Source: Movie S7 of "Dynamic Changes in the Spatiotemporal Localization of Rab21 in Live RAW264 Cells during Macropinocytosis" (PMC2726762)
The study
The authors film live RAW264 mouse macrophages expressing fluorescent fusion proteins to test whether, when and where Rab21 associates with macropinosomes. These are large fluid-filled endocytic vacuoles (0.2–5 µm) that form when cell-surface membrane ruffles close, and that later mature.

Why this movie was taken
It compares Rab21 with Lamp1, a membrane marker of late endosomes and lysosomes. The cell co-expresses GFP-Rab21 (shown green) and CFP-Lamp1 (shown red); where both signals overlap the display looks yellow to orange. The cell was stimulated with M-CSF, which enhances ruffling and macropinocytosis. Left panel: phase contrast. Right panel: merged fluorescence of the same field. Images were taken one channel after another on an inverted widefield epifluorescence microscope, every 10 s. No clock or scale bar is visible in the two frames checked, and playback frames may be repeated. Text labels and arrows are added by the authors.

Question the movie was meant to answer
Are Rab21 and Lamp1 found on macropinosomes, and if so, when is each present relative to the other?

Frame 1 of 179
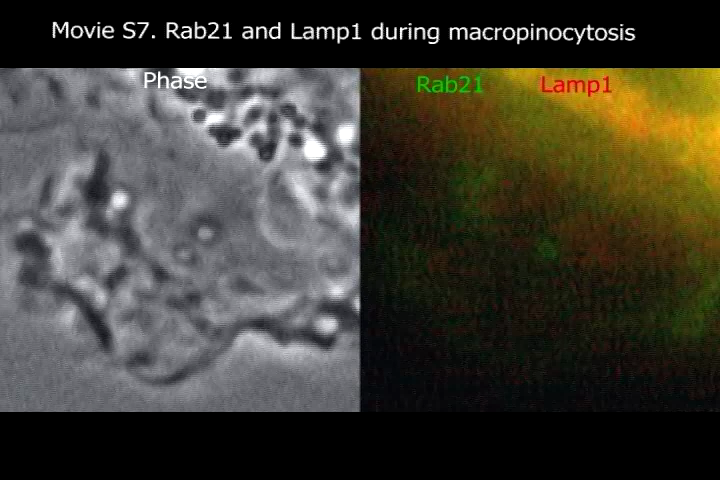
The macrophage is sampling its medium by macropinocytosis. M-CSF signalling drives actin to push up sheet-like ruffles, some of which curl and seal into fluid-filled vacuoles. In other work, these vacuoles move inward, shrink and exchange early endocytic regulators for late ones before meeting lysosomes. Rab21 is a GTPase that cycles on and off membranes, whereas Lamp1 is a transmembrane protein delivered largely by fusion with late endosomes and lysosomes, so comparing them asks where Rab21 falls on this maturation path.

The cell is already active. Dark, curved ruffles crowd its margin, and two small, round, phase-bright vacuoles lie in the thin cytoplasm behind them, probably recently closed macropinosomes, although their formation was not seen. A faint Rab21 spot roughly matches the smaller one, with no distinct Lamp1 signal there, which would fit a pre-lysosomal stage. The larger neighbour has no clear signal from either marker. Lamp1 is concentrated toward the thick, granule-rich cell body, where lysosomes normally cluster. Rab21 signal is also strong there, but out-of-focus light from this thick region means the overlap cannot prove that they share membranes. A weak Rab21 haze near the ruffles could be membrane-bound protein or simply deeper cytoplasm.

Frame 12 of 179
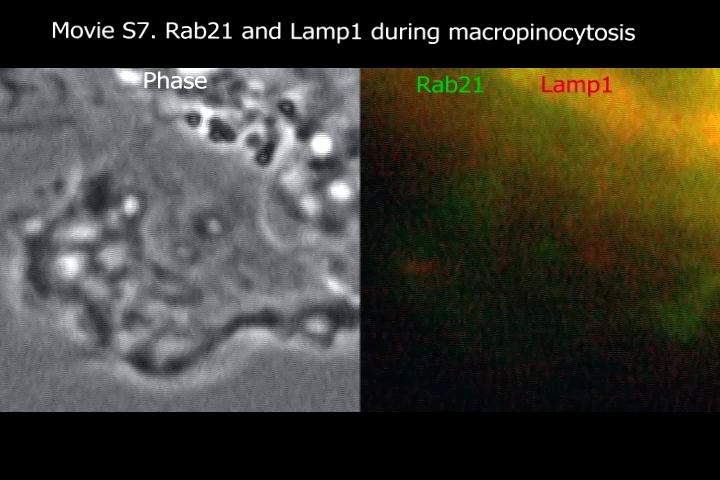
The macrophage is folding its ruffled margin into deeper cups. Ruffles on its outer flank have crowded together around several rounded, phase-bright spaces, and the lower edge has drawn in slightly and thickened into a dark, continuous fold. Actin-driven folding, perhaps with actomyosin contraction, would trap medium this way. Phase contrast cannot show whether these spaces have sealed, so they may be open cups rather than macropinosomes.

Behind the ruffles, the smaller vacuole has lost contrast and its Rab21 spot has nearly faded into the background. Rab21 may be leaving as the vacuole shrinks, but bleaching or a focus shift could look the same. The larger vacuole persists, has shifted slightly toward the cell body, and still lacks a distinct signal from either marker.

A faint Lamp1-biased streak has appeared among the ruffles, near a bright space. It might be a peripheral late endosome or lysosome, but because the channels were taken in sequence, moving ruffles can separate the signals falsely. It does not establish Lamp1 on a macropinosome.

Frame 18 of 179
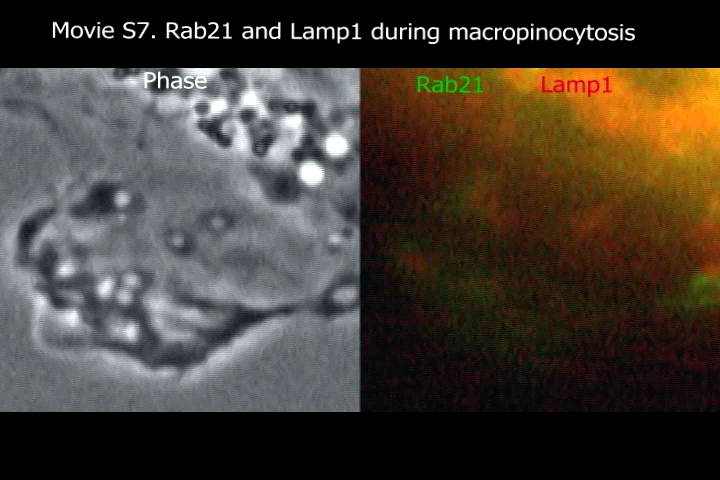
The macrophage is seen again after what is probably a skipped interval, with its ruffles reorganised and a Rab21-rich space at its lower margin. Folds, vacuoles and cell-body granules all change together in one step, more than in any earlier step, so how fast this happened is unknown. It is still the same cell: the bright vacuole by the upper fold and the pair of vacuoles behind the ruffles are recognisable. On the outer flank, a thin skirt of membrane lies beyond the dark folds, and the crowded spaces are now smaller bright ones, consistent with actin-driven remodelling; their closure cannot be judged.

Farther along the lower edge, Rab21 now forms a compact, brighter signal around a phase-bright space bounded by dark folds, where before the gap it was a diffuse patch around a similar space lower down. The two spaces may not be the same. Rab21 is probably on a forming or newly closed macropinosome, although folded membrane could add signal, and Lamp1 shows no distinct ring there.

Lamp1 looks about 40% stronger across the whole field, cell body and background included, so this is probably a change of exposure or display rather than new lysosomal membrane. Both vacuoles behind the ruffles lack a distinct ring of either marker. The Lamp1-biased streak among the ruffles remains, but is fainter.

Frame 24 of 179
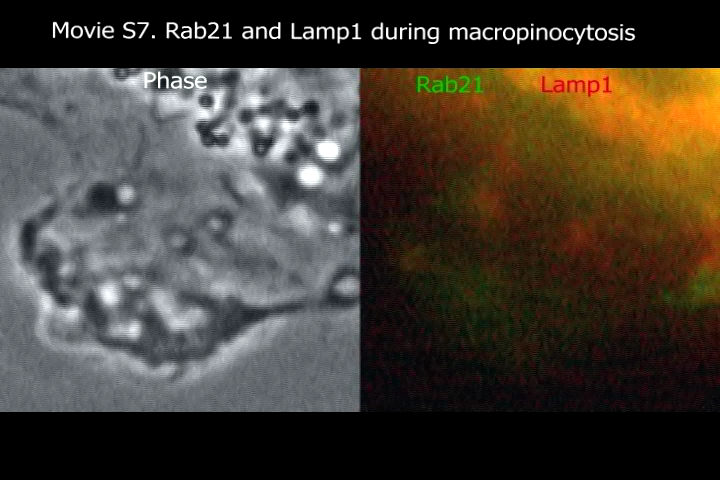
The macrophage keeps reshaping its ruffles, and Lamp1 compartments may now be approaching the vacuoles behind them. At the lower flank, several phase-bright spaces have given way to a larger, irregular one surrounded by thick, mottled folds. Neighbouring cups probably opened into each other or were rearranged by actin; fusion of sealed macropinosomes is not established.

Behind the ruffles, both vacuoles remain, the one nearer the cell body sharper and the other blurrier, so they probably differ in depth. A diffuse Lamp1 haze has become a compact spot beside the inner vacuole, and another Lamp1-rich spot lies near the phase-bright vacuole by the upper fold. These could be late endosomes or lysosomes coming close or docking, but focus could also sharpen them, and neither forms a ring showing Lamp1 in the vacuole membrane.

Rab21 around the space at the lower margin is dimmer and less compact, weakening the case for steady recruitment there. New bright patches near the cell body may be dorsal folds.

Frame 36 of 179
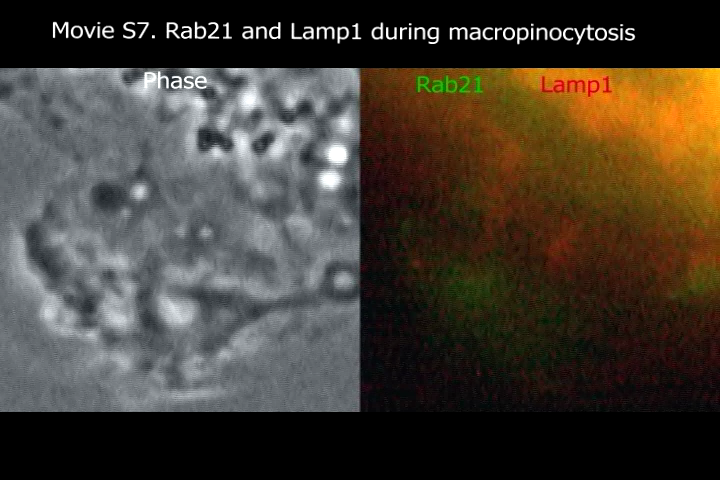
The macrophage is loosening its lower ruffle and spreading that margin while cups round up behind it. The thick fold has broken into thin, patchy lamella reaching farther over the substrate, and a narrower dark band remains inward. The irregular space has first smoothed, then become a compact oval, as expected if a cup is closing, though sealing is unproven.

Rab21 has strengthened into a broad patch over the outer-flank folds and smaller spaces, without matching Lamp1. It may be joining nascent macropinosomes, but stacked membrane could contribute. Farther along the edge, the space flagged earlier is now round with a complete dark rim and still carries Rab21, which revives the case for a Rab21-positive macropinosome.

The two vacuoles behind the ruffles have drawn together and look smaller; transport and shrinkage are plausible, though focus has changed. A Lamp1 spot still lies beside the inner one after that shift, consistent with docking, but forms no ring. The Lamp1 spot near the upper vacuole has dispersed, so that contact was not sustained.

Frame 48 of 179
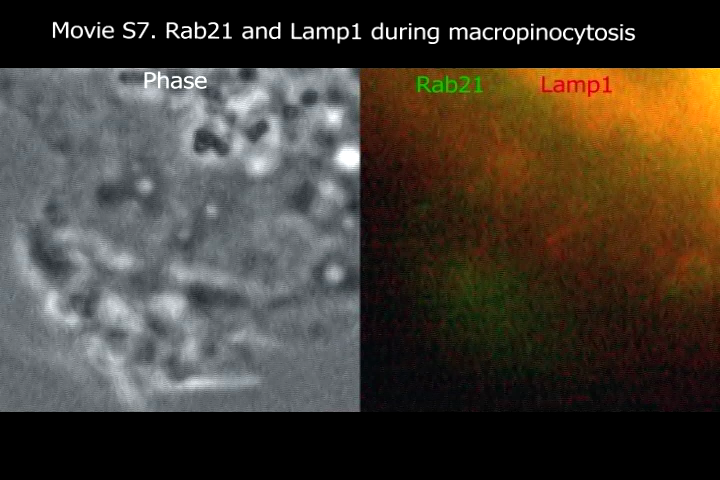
The macrophage may be beginning to exchange Rab21 for Lamp1 on the vacuole at its lower edge. As the dark fold beside it thins away, this round, dark-rimmed vacuole stays intact and moves slightly inward, strengthening the case that it has sealed. Its Rab21 signal falls by roughly a quarter while a Lamp1-rich arc becomes clearer along its side facing the cell, as expected if late compartments are delivering membrane. The arc is diffuse and does not close into a ring, and the vacuole is moving into the Lamp1 haze around the cell body, which could account for it.

Closer to the outer flank, the oval space rounds up and then becomes irregular, so I would no longer treat its rounding as a sign of closure. Rab21 persists over the neighbouring folds without comparable Lamp1.

The inner vacuole behind the ruffles moves toward the cell body, leaving the now streak-like Lamp1 signal behind, which argues against stable docking. In the cell body, only one of two bright vacuoles remains in view, at the very edge of the field. The other may simply have moved out of view, so this is not evidence of fusion.

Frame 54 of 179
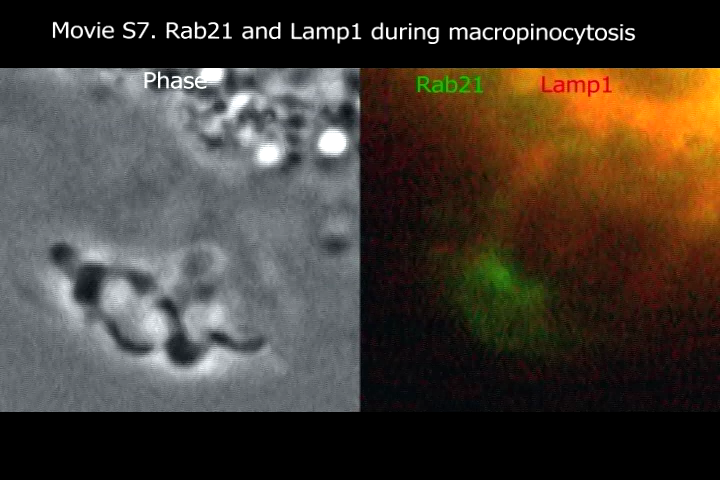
This macrophage is folding ruffles around pockets of medium at its margin, with Rab21 concentrated there and little Lamp1. The recording has jumped: ruffles, vacuoles and granules are all replaced in a single step. It is probably the same cell after a skipped interval, because the thick cell body still lies in the same place with nearly the same Lamp1 and Rab21 brightness, but no single structure can be matched, so another cell is not excluded. The earlier lower-edge vacuole can no longer be followed, so its possible exchange of Rab21 for Lamp1 stays unresolved.

Here, thick, dark, curved ruffles partly encircle several phase-bright spaces, as expected for macropinocytic cups, while the lamella behind is smooth and nearly free of vacuoles. Rab21 covers this cluster and is brightest along its inward side, so it may be joining cups or newly closed macropinosomes early. Stacked membrane could also raise the signal, and no ring resolves around a single space. Lamp1 is strongest in the granule-rich cell body, consistent with a pre-lysosomal stage at the margin, but sealing is not shown.

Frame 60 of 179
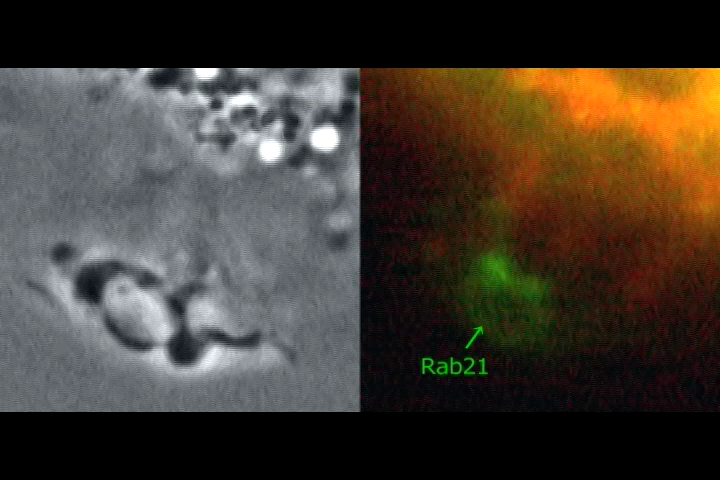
The macrophage is drawing its ruffles into one well-defined cup, and Rab21 is becoming more concentrated along it. The two-lobed, phase-bright space nearest the outer flank has opened into a single smooth oval with dark folds around nearly all of its edge. Rounding like this would fit a cup closing into a macropinosome, but phase contrast cannot show whether it has sealed.

Rab21 is brighter along the inward fold and at the junction with the neighbouring space, and fainter around the oval's outer side, where the authors' arrow points. This partial outline supports recruitment to the cup membrane better than the earlier diffuse patch did, although the brightest parts coincide with thick folds, so stacked membrane may still contribute. Lamp1 shows no matching rise and stays concentrated in the cell body, so Rab21 appears here without detectable Lamp1.

A faint ring-like fold inward of the cluster has disappeared, probably by flattening or leaving focus.

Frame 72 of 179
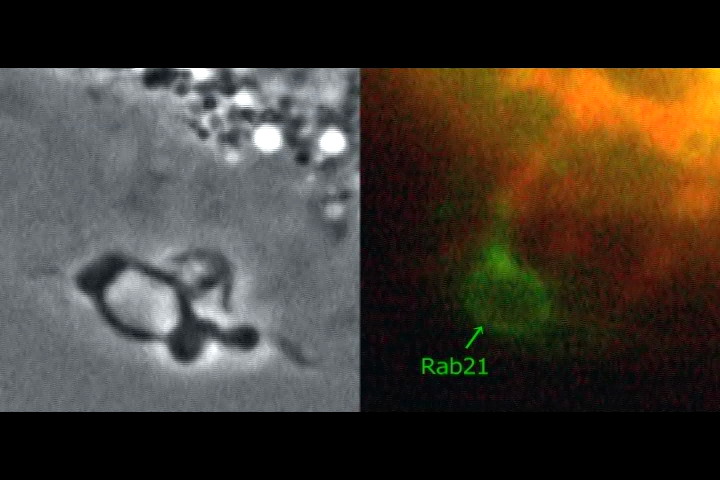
The macrophage now carries Rab21 around most of one macropinocytic cup or newly closed macropinosome. The earlier bright band along its inward fold has evened out into a faint ring matching the phase-bright oval, with a stronger patch left at the inward pole. The thickest dark folds, at the oval's ends and beside it, are not the brightest in Rab21, so stacked membrane alone explains the signal less well than before. Rab21 is probably on the vacuole's limiting membrane, and the weaker signal inside could be membrane above and below.

The dark rim has become more continuous and the oval keeps its size, as expected for a cup near or past closure, though sealing remains unproven. Beside it, a ruffle has curled around a small bright space, probably starting another cup, while the neighbouring space narrows.

Lamp1 forms no ring here. A faint Lamp1-biased streak points from the cell body toward the Rab21 patch, perhaps tubular lysosomes, but contact is not resolved.

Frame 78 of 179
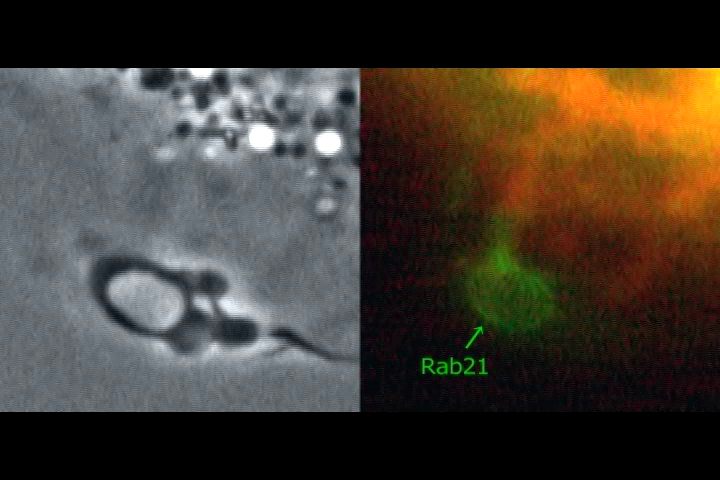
The macrophage is smoothing the Rab21-bearing cup into a rounder compartment, as expected when membrane tension evens out a cup near or past closure. The oval has lost its angular corners, and the thick fold at its outer end has merged into a more uniform dark rim, perhaps as the actin-rich ruffle there relaxes. Adjoining folds still touch its other end, so sealing remains unproven.

Rab21 stays with the oval through this reshaping, including where the outer fold thinned, which favours protein on the limiting membrane over stacked ruffles. Its patch at the inward pole has narrowed, while the side facing the neighbouring folds is brighter, so the ring is uneven. Lamp1 still does not outline the oval, and its streak toward the cell body is more diffuse.

The curled ruffle beside it has collapsed into a compact dark knob and lost its bright centre, so the new cup I suggested earlier probably failed to enclose a lasting vacuole.

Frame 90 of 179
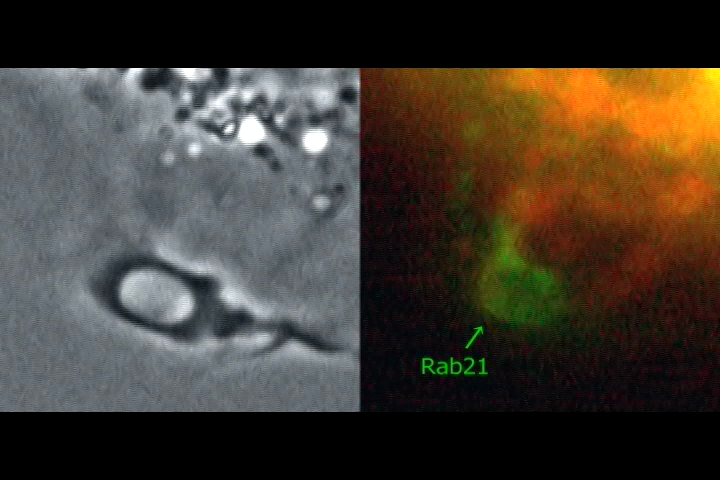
The macrophage is consolidating the folds around its Rab21-bearing compartment, while Rab21 stays on that compartment as it moves and starts to shrink. The separate dark knobs beside the oval merge into one tapering ridge, squeezing out the bright gap between them, probably as actin-rich ruffles collapse together. The oval keeps its smooth outline and slides slightly along the margin toward this ridge, while its lumen narrows and loses about a tenth of its visible area. In other work, macrophage macropinosomes shrink by releasing sodium and chloride, with water following (PMC9630563); pressure from the collapsing folds or a focus change could also narrow the lumen here. Its persistence while neighbouring folds rearrange fits a sealed macropinosome, but the ridge still touches it.

Rab21 shifts with the oval, supporting attachment to its membrane, although the signal now looks more filled than ring-like. The patch at the inward pole persists as a short projection over thin cytoplasm with no matching dark fold, so stacked ruffles are an unlikely cause. It may be a membrane tubule or a group of Rab21 vesicles. Diffuse Lamp1 lies near its tip, but Lamp1 still does not outline the oval, so proximity here is not evidence of fusion.

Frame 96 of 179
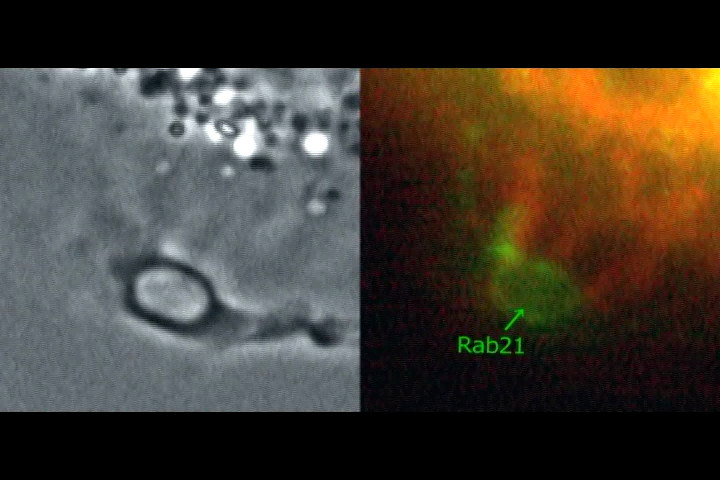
The macropinosome is pulling free of the ruffles that made it and still shrinking, while Rab21 stays on its membrane. The thick ridge beside it has thinned and spread into low, grey lamella with one dark knob farther along, probably as ruffle actin disassembles, leaving only a tapering tail at the oval's end. The compartment slides further along the margin, loses about another 7% of its visible lumen area and now has a thin, nearly uniform dark rim. Keeping its shape as the folds relax is the best evidence yet that it has sealed, though a narrow opening can't be excluded.

Rab21 moves with it at about the same strength and is again slightly ring-like where the folds have gone, so the filled look noted before probably came partly from overlying membrane or focus. The projection at the inward pole has brightened into a compact spot, which could be a tubule base or clustered Rab21 vesicles. A Lamp1 streak from the cell body reaches toward its tip and another lies near the oval's far end, but Lamp1 still forms no ring, so lysosomes may be approaching without detectable fusion.

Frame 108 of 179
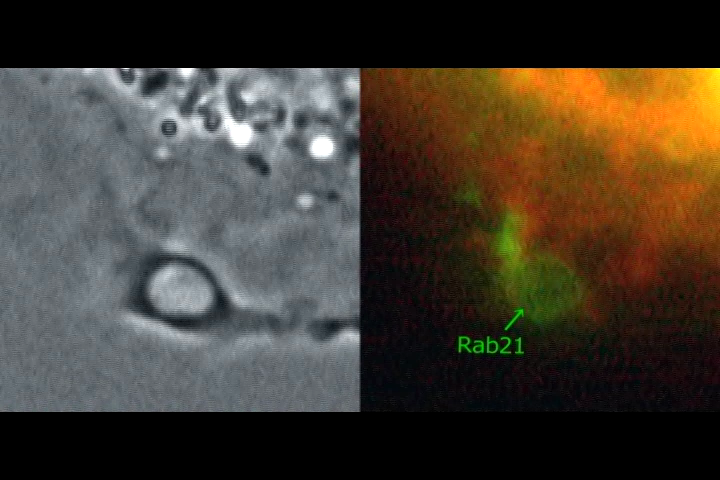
The macropinosome is rounding up and losing a little more volume, while Rab21 stays on its membrane. Its long axis shortens by about 15% while its short axis widens by only about half that, so its visible lumen area falls by a further 8%. Relaxation of surrounding actin and loss of pull from the marginal folds would let membrane tension round it this way, and fluid leaving the lumen would shrink it. The tapering tail joining it to those folds thins. This supports a sealed vacuole, though the remaining tail means a connection to the surface cannot be excluded.

Rab21 follows the rounder outline as a faint, uneven ring. The bright spot at its inward pole has stretched into a short rod that continues along the vacuole's shoulder. The vacuole slides along the margin while the rod hardly moves, yet the two stay in contact. An attached tubule could stretch in this way, but a separate Rab21 structure lying against the vacuole would look the same. A separate Rab21 spot beyond it is more compact, perhaps a vesicle, but budding was not seen.

Lamp1 remains near the rod's tip and in small patches beside the vacuole, without outlining it. Lysosomes may be close, but Lamp1 delivery is not yet evident.

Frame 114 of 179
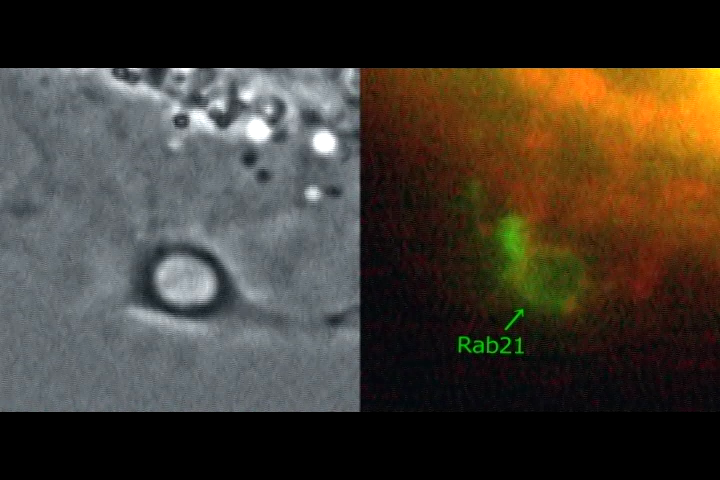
The macropinosome is drawing inward without changing size, while Rab21 becomes clearer on its limiting membrane and a first Lamp1 patch touches its rim. It shifts toward the cell body as the marginal fold fades to a faint strand, probably as the last ruffle actin disassembles. Its visible lumen keeps the same area, so the earlier shrinkage has paused; the thicker dark rim is probably a small focus change.

Rab21 now outlines the vacuole as a faint ring with a slightly darker centre, somewhat better evidence for membrane-bound protein than the earlier filled look. The rod at its inward side is brighter and thicker and still touches the ring, as expected for a persistent tubule or a tightly attached vesicle cluster. The separate spot beyond it is dimmer.

Small Lamp1-biased patches touch the ring's inward and outer edges. On the far rim, Lamp1 rises by nearly half in this one step, while Rab21 there does not fall. These may be late endosomes or lysosomes making contact, but movement between channel exposures could produce such fringes, and Lamp1 does not yet form a ring.

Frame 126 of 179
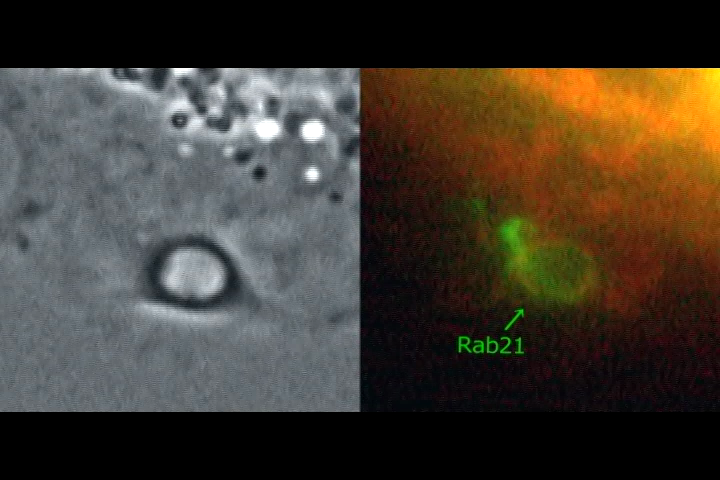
The macropinosome is holding its volume and Rab21 coat while losing its last visible link to the marginal folds, and Lamp1 is spreading along its far rim. It slides slightly along the margin and inward, and the strand beside it shortens to a faint taper, as expected if residual ruffle actin is disassembling. Its visible lumen keeps nearly the same area and shape.

Rab21 still follows the limiting membrane as an uneven ring. The rod stays in contact but becomes narrower and slightly hooked, favouring a flexible tubule, and the separate spot beyond it persists without visible budding.

The compact Lamp1-biased patch on the outer rim has lost its sharp outline, but its signal has not gone: the rim there stays brighter than both the lumen and the cytoplasm beyond, now as a smooth arc. This is probably a first trace of Lamp1 in the membrane. It is unlikely to be Rab21 light leaking into the Lamp1 channel, because an equally strong Rab21 coat showed almost no such arc when the cup first rounded up. Background is still a possible contribution, and a diffuse Lamp1 patch lies nearby. Rab21 therefore precedes Lamp1 here and is still present as Lamp1 begins to appear.

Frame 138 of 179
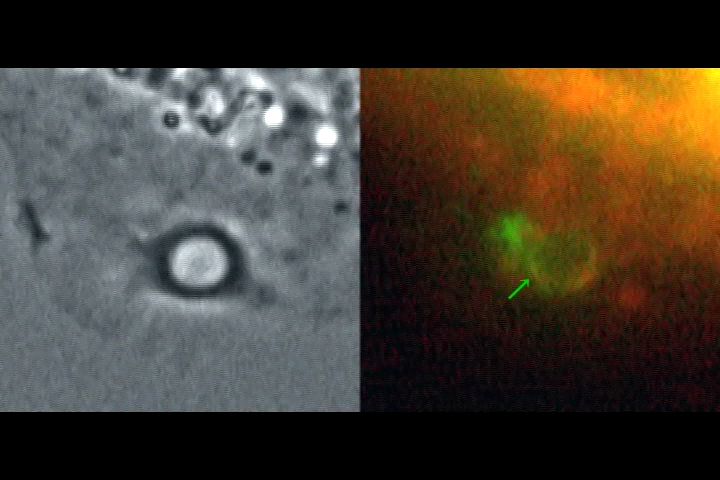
The macropinosome is rounding up, losing a little volume, and gaining Lamp1 on a membrane that still carries Rab21. The lumen's long axis shortens without matching widening of the short axis, its visible area falls by about 6%, and the vacuole shifts slightly inward, as expected if fluid and membrane are leaving; a small focus change could contribute, since the dark rim also thickens.

Rab21 now forms a thinner ring around a darker centre, at about the same strength on the side away from the cell body. The attached rod has lost its hook and become a broader, diffuse patch, while the separate spot beyond it has faded. A tubule may have retracted or broken into clustered vesicles, but no budding is visible.

On the far side, the Lamp1 arc has strengthened by about 40% and now stands clearly above both lumen and cytoplasm. Because Rab21 has not fallen there, the two markers probably share this membrane for a time rather than switching places at once. A compact Lamp1 spot lies a short distance away and roughly matches a small dark body near the end of the taper, so it is probably a late endosome or lysosome. It remains separate from the vacuole, and fusion is not established.

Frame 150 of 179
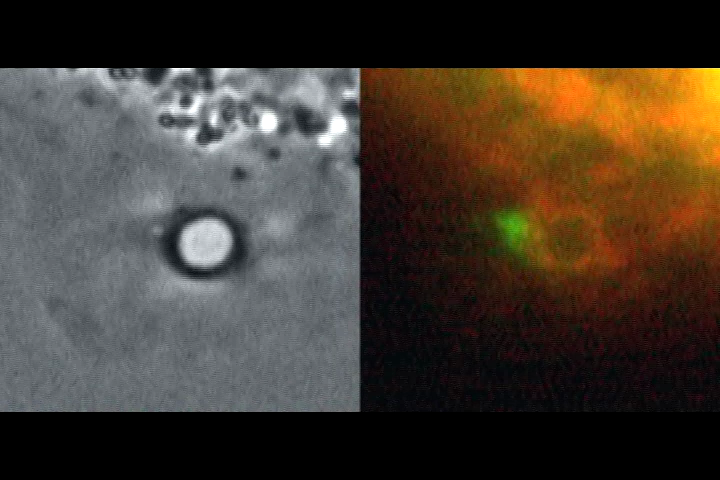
The macropinosome completes a Lamp1 ring and begins to lose Rab21 from its limiting membrane, in that order. First, a compact Lamp1 spot sits within the Lamp1 arc on its far rim, and the spot that had stood apart is no longer distinct. An elongated Lamp1 body also comes up to its inward side, matching a small dark body in phase contrast and so probably a late endosome or lysosome. Rab21 is still undiminished at this point. Both Lamp1 spots then disappear as distinct bodies, and a Lamp1-rich ring outlines the vacuole. Lamp1 delivery by fusion would explain this order, but no fusion was caught, and background from the cell body may add to the ring.

Rab21 then weakens by roughly a third on the side away from the cell body, leaving a fainter but visible outline, and remains in a bright patch at the vacuole's side. It may be dissociating from the main membrane, or being sorted into a tubule or vesicles there.

The vacuole is now rounder, about 5% smaller in outline and closer to the cell body, with no visible tail. The last step carries it about twice as far inward as a usual step, and the cell-body granules also change, so images may have been skipped or movement has sped up; how quickly Rab21 fell is therefore uncertain.

